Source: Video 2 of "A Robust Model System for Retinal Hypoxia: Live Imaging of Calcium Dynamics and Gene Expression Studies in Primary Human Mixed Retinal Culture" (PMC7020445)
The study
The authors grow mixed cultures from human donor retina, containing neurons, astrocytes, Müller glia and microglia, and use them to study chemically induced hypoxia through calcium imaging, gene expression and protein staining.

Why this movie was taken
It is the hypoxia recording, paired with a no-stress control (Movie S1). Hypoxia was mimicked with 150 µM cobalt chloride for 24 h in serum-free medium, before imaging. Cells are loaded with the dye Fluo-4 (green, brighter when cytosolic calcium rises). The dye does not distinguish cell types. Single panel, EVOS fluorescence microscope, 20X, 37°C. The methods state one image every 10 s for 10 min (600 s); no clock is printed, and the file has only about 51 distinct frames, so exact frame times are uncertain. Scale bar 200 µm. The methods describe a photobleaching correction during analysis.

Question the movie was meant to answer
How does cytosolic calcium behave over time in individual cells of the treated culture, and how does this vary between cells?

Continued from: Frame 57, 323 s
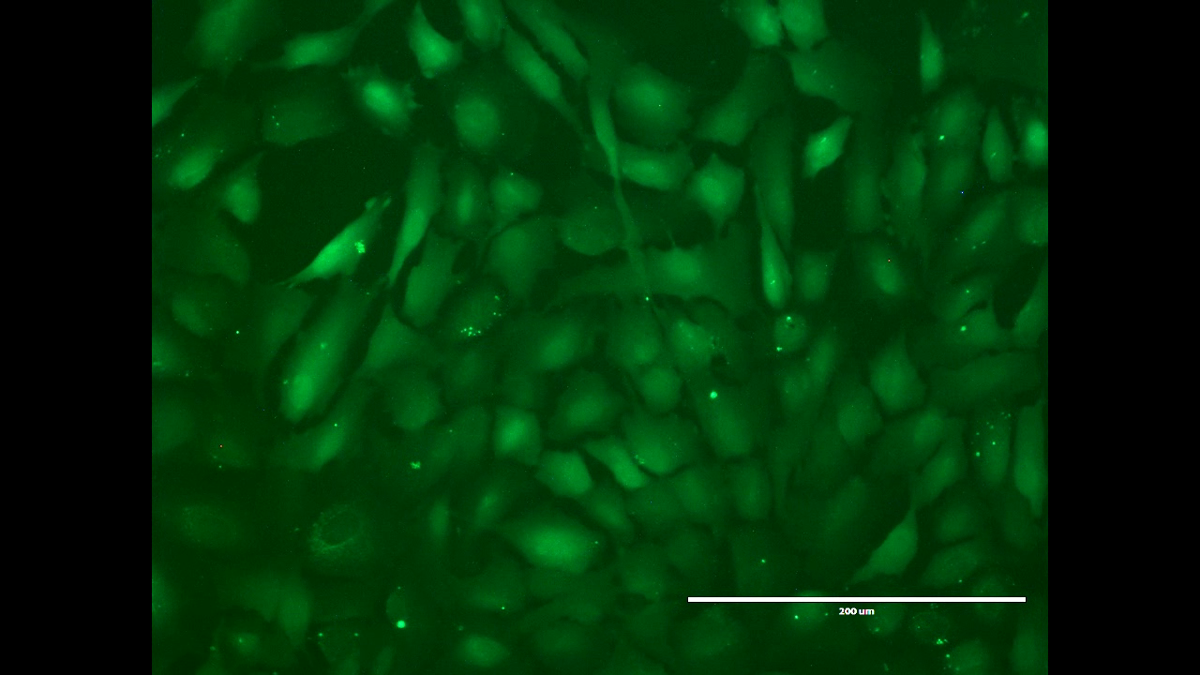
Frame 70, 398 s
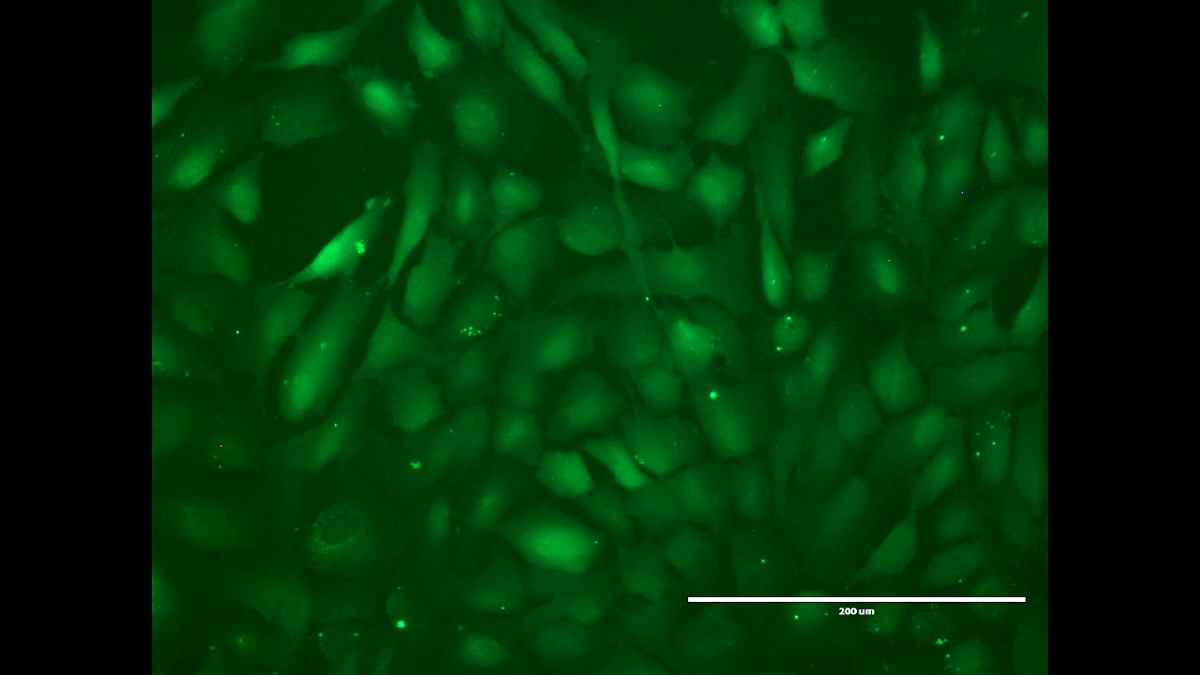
The small vacuolated cell runs a third calcium pulse: its Fluo-4 is high at 346 s and falls by 375 s, while its inclusions still exclude dye. Three reversible rises, at roughly 104, 248 and 346 s, make recurrent release and clearance more likely than overload. The teardrop-shaped spindle just above brightens modestly in the same image, which could be brief local coupling.

The polygonal cell in the central sheet climbs to its third peak at 346 s and is low again by 398 s; the far-edge cell, already past its peak, falls too. These falls are much larger than the mild dimming elsewhere, so bleaching cannot account for them and pumps and exchangers probably restore calcium. Third peaks about 145 s after the second make a slow oscillation, in which the ER store refills between releases, a reasonable reading. The nuclear area of the puncta-ringed cell fills a third time at 346 s, about 100 s after the last.

Late on, the dark-speckled cell beside the long process brightens, and so does the brightest spindle, which gains signal while the field fades. Its high signal therefore still varies with calcium, probably on top of heavy dye loading or a raised baseline.

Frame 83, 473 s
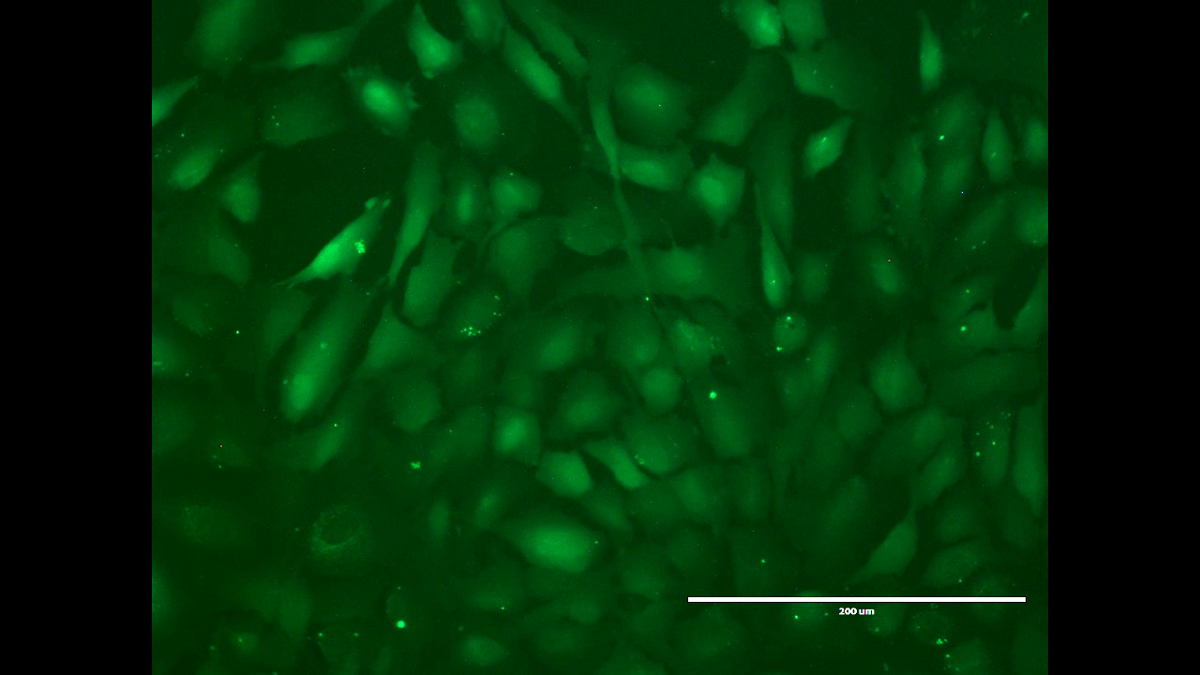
Two neighbouring cells at the far edge raise calcium in the same images, by 421 s and higher at 450 s, then both come down by 473 s, one almost fully. At other times these two pulsed apart, so shared timing here could be intermittent coupling or chance. The slender spindle's broad companion and a broad cell near the puncta-bearing oval one also run transients through 421–450 s and fall by 473 s. These falls are far larger than the field's mild dimming and fit clearance by pumps and exchangers.

The dark-speckled cell beside the long process ends its rise more gradually: Fluo-4 is still high at 421 s, drops most by 450 s and is lower still at 473 s. Its puncta and dark inclusions remain in place, so the cytosol is probably losing calcium rather than the cell losing dye. A slow decline could mean that release or entry tapers while pumps clear the remainder.

The polygonal cell in the central sheet does the opposite. It is slightly brighter at 450 s, then rises sharply by 473 s, filling its body and probable nucleus: a fourth rise, about 130 s after the third peak, so its store has again refilled. Its immediate neighbours barely change, which again favours a local trigger.

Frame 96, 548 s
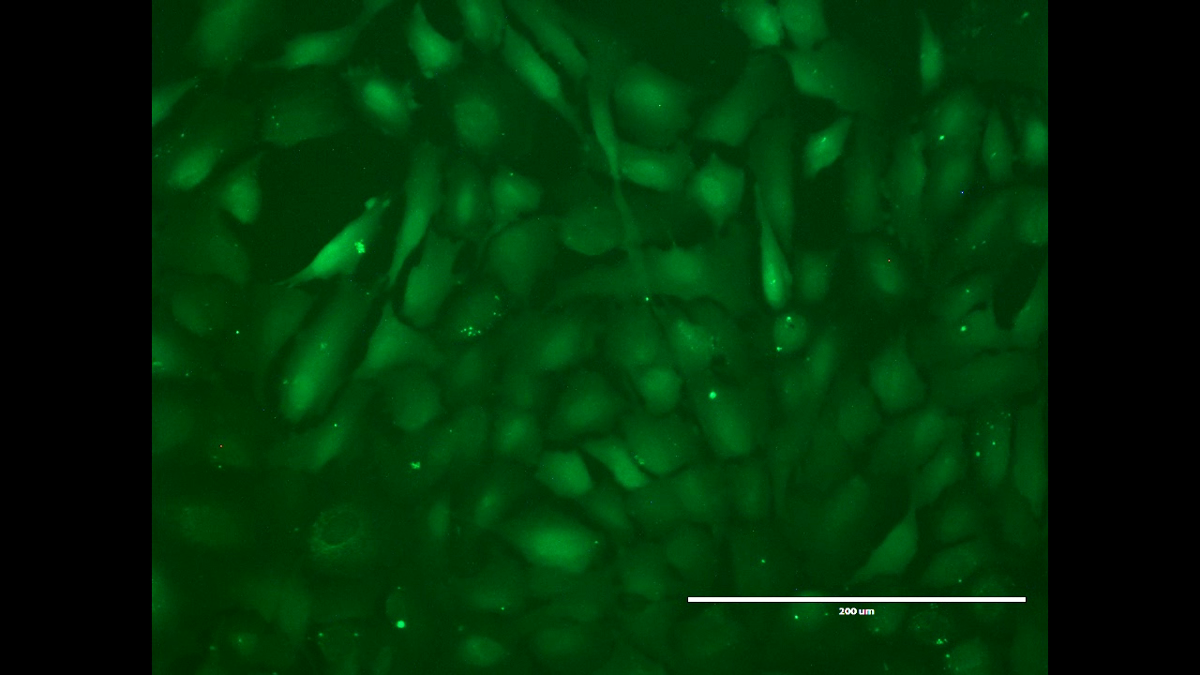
The polygonal cell in the central sheet ends its fourth calcium rise: Fluo-4 is still raised at 496 s and is close to its neighbours' level by 519–548 s. The cell keeps its outline and the adjoining cells barely change, so pumps and exchangers in that cell are probably clearing calcium, rather than dye leaking out or the whole sheet bleaching.

Otherwise the culture is quieter than before, with few cells making a sharp step up or down, but slower changes continue. The teardrop-shaped spindle gains signal over each new image to 548 s, and the flat, triangular cell between the large elongated cell and the puncta-bearing oval one rises by 519 s and holds. Such slow or sustained rises could reflect entry that outlasts store release. The large elongated cell eases, at a rate bleaching could largely account for, and a cell at the far edge starts to brighten by 548 s. The brightest spindle stays high among dimmer neighbours, which fits heavy loading or a raised baseline, but Fluo-4 alone cannot separate these. The quiet may simply be a lull between pulses and is no evidence of failing signalling.

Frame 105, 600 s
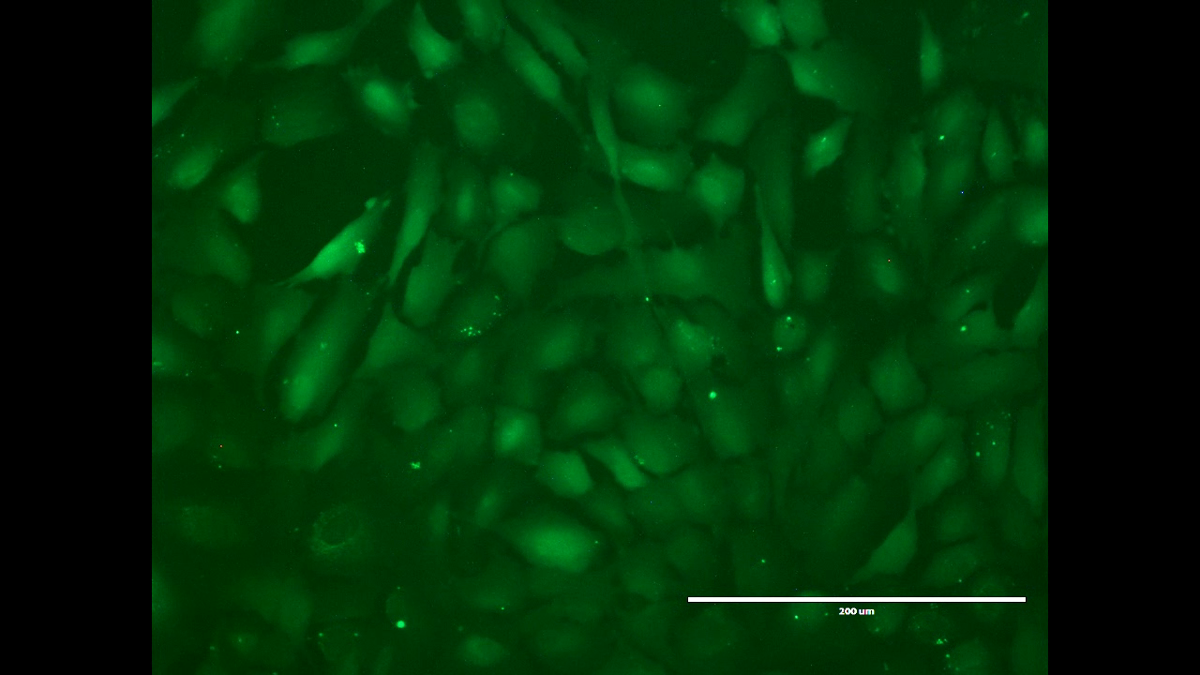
Single cells raise their calcium sharply again, so the culture is still signalling when the recording stops. The polygonal cell in the central sheet begins to gain Fluo-4 by 571 s and is clearly brighter in the last image, its fifth rise, while the cells touching it barely change; its stores have probably refilled once more. At the far edge, one cell peaks near 571 s and falls as the cell next along brightens; coupling is possible, but two staggered changes do not show a wave. The flat, triangular cell beside the large elongated one loses signal, more than the mild dimming elsewhere, so it is probably clearing calcium.

Over the ten minutes, calcium pulses are widespread rather than rare: about half of the cells show at least two reversible rises of a fifth or more, each with its own timing, and a few repeat every 100–150 s. The brightest spindle stays high throughout. These cobalt-treated cells can still lower calcium after raising it, but this recording alone cannot show whether cobalt changed their activity.

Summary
This mixed retinal culture balances calcium entry and store release against clearance by pumps and exchangers, and Fluo-4 reports the changing balance in each cell. The file holds only 25 different images, about 25 s apart if they span the stated 600 s, and the first is dimmer than the rest by a uniform factor. After allowing for that and for bleaching, which removes about half the signal, scattered cells rise and fall independently throughout. The central polygonal cell peaked near 52, 202, 346 and 473 s and was rising a fifth time at the end; a far-edge cell peaked near 52–75, 173–202, 323, 450 and 571 s. The rounded cell near the spiny one surged once, at 75 s, and declined over the next minute or more. The small vacuolated cell pulsed near 104, 248 and 346 s. Sharp changes became fewer after about 420 s. Cells stayed attached and kept their outlines, and the brightest spindle kept its lead with fluctuations. IP3-driven release in glia is plausible but untested.

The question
The movie answers it largely in kind, not in absolute terms. Cells differ in onset, duration and number of pulses: about four in five show at least one rise of a fifth or more, about half show two or more, and a few repeat every 100–150 s. Comparing 52, 75, 104 and 202 s shows this best, because the rounded cell near the spiny one brightens between 52 and 75 s while the polygonal cell falls, which bleaching or exposure cannot produce. In the no-stress recording (Movie S1), analysed the same way at matched sampling, pulses were rarer and smaller: 3% of 87 cells had two or more such rises, against 52% of 125 here. That fits more oscillation after cobalt, but it is one field each at different cell densities, so cause is not shown. Absolute calcium, cell identity and exact kinetics remain unresolved.

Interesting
First, some cells pulse repeatedly and fairly regularly while touching neighbours stay quiet. Cells 25–40 µm apart were no more synchronous than distant ones. This could mean cell-autonomous store release with weak coupling. The missing wave front is weaker evidence, because astrocyte waves travel at about 9–23 µm/s (PMC5640625) and could cross much of the field between images. I am sure of the recurrence, less sure of the mechanism. BAPTA-type dyes, Fluo-4 included, can themselves induce slow spikes in neurons (PMC2835761), although the quieter control makes dye alone an unlikely cause. Faster imaging with IP3-receptor or SERCA inhibitors, gap-junction or purinergic blockers, a genetic indicator and later cell-type staining would test it.

Second, calcium pulses persist after cobalt, which is known to block many voltage-gated calcium channels. If cobalt remained during imaging, store release becomes more likely, but its presence is unknown and I hold this weakly. Imaging with and without cobalt, in calcium-free medium, would help; cobalt's effect on Fluo-4 itself should also be checked.

Third, one cell has a ring of puncta around a dark nuclear area, which filled near 150, 248 and 346 s and darkened between. The puncta probably hold compartmentalised dye. Because the ring stayed sharp and the filling recurred about every 100 s, I now favour nuclear calcium over a focus shift, with moderate confidence. Lysosomal, mitochondrial and nuclear markers with confocal stacks would decide.

